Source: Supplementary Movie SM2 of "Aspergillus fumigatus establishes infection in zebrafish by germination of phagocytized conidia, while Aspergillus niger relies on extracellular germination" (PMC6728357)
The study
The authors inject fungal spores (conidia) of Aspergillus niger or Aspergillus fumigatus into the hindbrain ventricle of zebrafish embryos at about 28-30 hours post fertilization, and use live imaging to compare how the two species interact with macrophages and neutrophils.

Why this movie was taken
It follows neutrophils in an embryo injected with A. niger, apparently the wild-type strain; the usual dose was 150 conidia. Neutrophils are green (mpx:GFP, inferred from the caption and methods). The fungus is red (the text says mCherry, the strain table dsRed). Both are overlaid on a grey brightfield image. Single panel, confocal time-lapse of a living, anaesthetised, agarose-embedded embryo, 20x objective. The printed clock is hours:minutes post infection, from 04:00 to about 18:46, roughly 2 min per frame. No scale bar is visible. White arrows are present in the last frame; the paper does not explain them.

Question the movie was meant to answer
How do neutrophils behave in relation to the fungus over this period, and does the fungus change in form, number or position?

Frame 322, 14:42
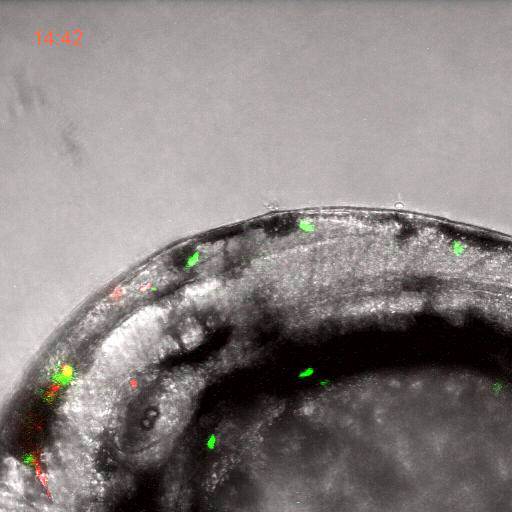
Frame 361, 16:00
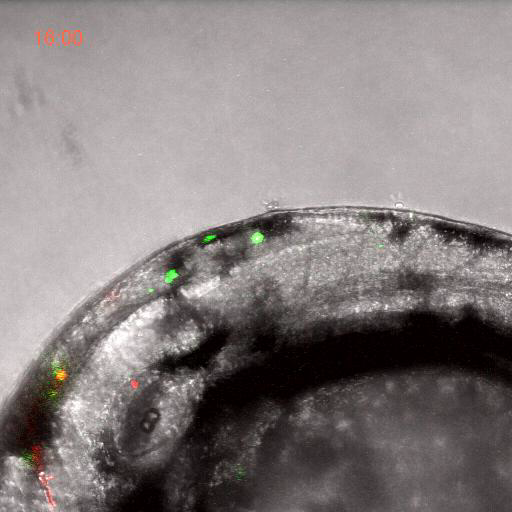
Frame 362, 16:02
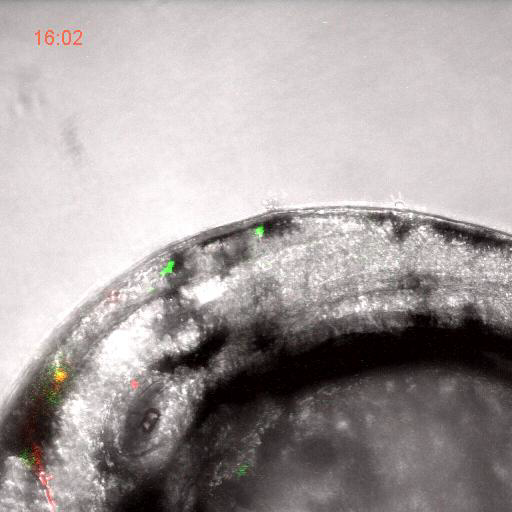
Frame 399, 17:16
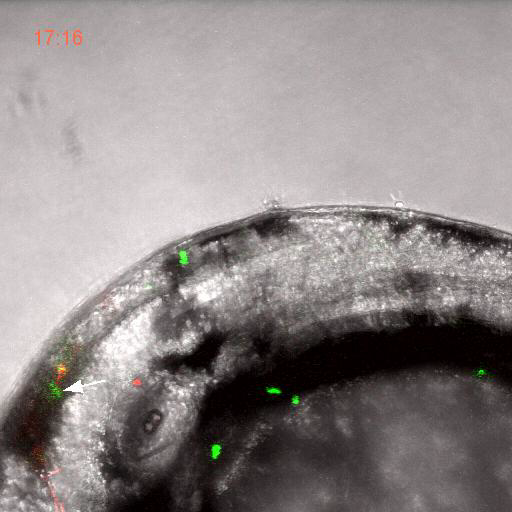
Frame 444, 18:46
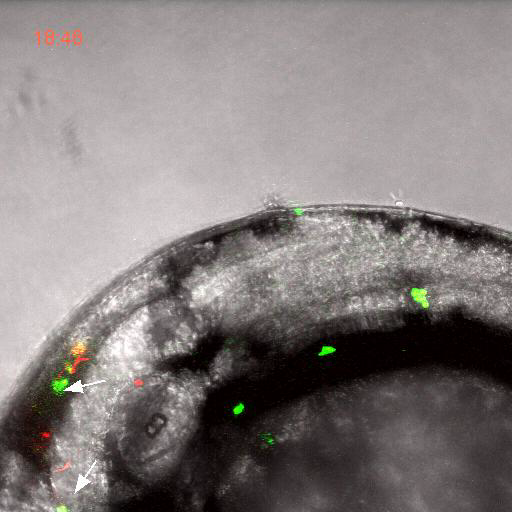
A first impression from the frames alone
The filament with a neutrophil at its end seems to stall, while an uncontacted sister filament grows and branches. Seen: neutrophil signal sits at the far end of the first rear filament from about 16:58 to 18:46, and the filament is not seen to extend past it. In the same period a second filament from the same cluster appears (18:04-18:16), lengthens and branches by 18:46, with no neutrophil at its free end. Inference: one neutrophil may locally block tip growth, and the colony may escape from an unguarded site. The two filaments share embryo, cluster and time, so they form a rough internal control. Depth could hide growth of the first tip or bring the second into view.

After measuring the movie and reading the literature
Neutrophil-capped fungal thread does not clearly stall
A white blood cell does sit at the end of one fungal thread for nearly two hours, but the visible thread almost doubles in length while the supposedly untouched neighbouring thread hardly lengthens and has its own white-cell signal at one end, so the movie does not show that the cell stops growth there.

The first reader saw a neutrophil at the end of one hypha, judged that hypha stalled, and contrasted it with an untouched sister that grew and branched. The tests that would settle it, z-stacks, many tips and neutrophil depletion, cannot be run on this flat movie. The tests that could be run went against it.

The neutrophil is real. From about 16:54 to 18:46 a green cell sits at the far end of the first filament, almost fixed in the tissue, with no red beyond it. This is one filament in one embryo.

The stall is not seen. The fungal cluster at the other end moves about 25 px, while tissue shifts by 3.5 px at most. The straight span grows from 23 to 41 px. A continuous red path joins the two throughout and lengthens from 25 to at least 38 px, and its weakest point is always well above control paths. The hypha may be growing and pushing its cluster back, or being pulled, straightened or rotated into the plane; which one is untested.

The control fails too. From about 18:18 the sister filament has a compact green spot at one end that is not bleed-through. Its extent changes only from about 21 to 24 px by 18:46, and its lower arm comes into view abruptly. A third tip without a neutrophil advances only about 5 px/h. So the 'blocked' filament shows the largest apparent lengthening of the three.

Free tips can also stall. In SM10, a fish lacking phagocytes, one A. niger tip grows and then stays put for about 96 min while neighbours lengthen. It lies outside the skin, so it is only a caution.

The idea itself is published: human neutrophils stall A. fumigatus tips in microchannels, which then branch and escape (PMC5261818). The source paper's SM2 caption marks germination and growth and reports no stall; its SM5 caption notes a neutrophil on a growing tip. In Figs 3, 4, 6 and 7, I found no tip analysis under contact. I measured the SM5 hypha: 13.4 px/h before contact, zero after, with a side branch about 20 min after first touch. This is a better lead than SM2, but it is one A. fumigatus hypha, which had slowed twice before with no neutrophil seen at its tip, and its other end slowed too.

Conclusion: a neutrophil is parked at one hyphal end; the stalled-versus-free contrast is not supported in this movie.

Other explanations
1) True local tip block, with span growth due only to cluster movement or unfolding. For: the far end is fixed in tissue, no red beyond it, capping coincides with arrest in SM5. Against: span nearly doubles, sister not untouched and barely lengthening, free tips can stall too (SM10). About 0.2; not separable without z-stacks.
2) The hypha grows past or under the cell, hidden by depth or pigment. For: dark region. Against: no red beyond the cell. About 0.15.
3) Green at the second filament is bleed-through. Against: G/R 1.11 versus 0.19-0.23 on equally red parts of the same filament. About 0.05. Whether the spot is a whole neutrophil, a fragment or taken-up GFP is unknown.
4) The second filament is a new evasive branch. For: it first appears during contact. Against: its lower arm resolves abruptly, little elongation. About 0.15.

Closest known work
PMC5261818 (Ellett 2017; opened, passages read): nearest. A. fumigatus with human neutrophils in microfluidic channels: neutrophils inhibit tips, at least one hypha usually escapes, new branches form, independent of NADPH oxidase and NETs. Same: the proposed idea of local block plus escape. Differs: species, in vitro, quantified; SM2 does not show it. Left as new from SM2: nothing. Left from SM5: one possible in vivo instance.
PMC10174577 (opened, passages read): A. fumigatus germlings escaping human neutrophil clusters by extending hyphae; cites Ellett for branching on contact.
PMC6091969 (opened, passages read): zebrafish, neutrophils kill germinated A. fumigatus; no single-tip analysis in the passages read.
PMC8986117 (not opened, abstract opening only): phagocyte control of hyphal growth in larval zebrafish.

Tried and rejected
Tissue drift as cause of cluster motion: too small. Bleed-through as cause of the second green spot: rejected. The lower arrowed filament with a neutrophil near its end as a second test: runs out of frame. Base tracking by brightest yellow jumped to the second green spot after frame 432, so a local tracker was used. Automatic SM10 tip bands were noisy; only the band at y 205-225, which the pictures confirm, is used: that tip moves from x 186 at frame 100 to 167 at frame 109, then stays at 166-167 to frame 121 (8 min per frame), while nearby hyphae lengthen. It lies outside the skin, so conditions differ, but it shows the method detects both growth and a stall. No conversion to micrometres: no scale bar in the movie.

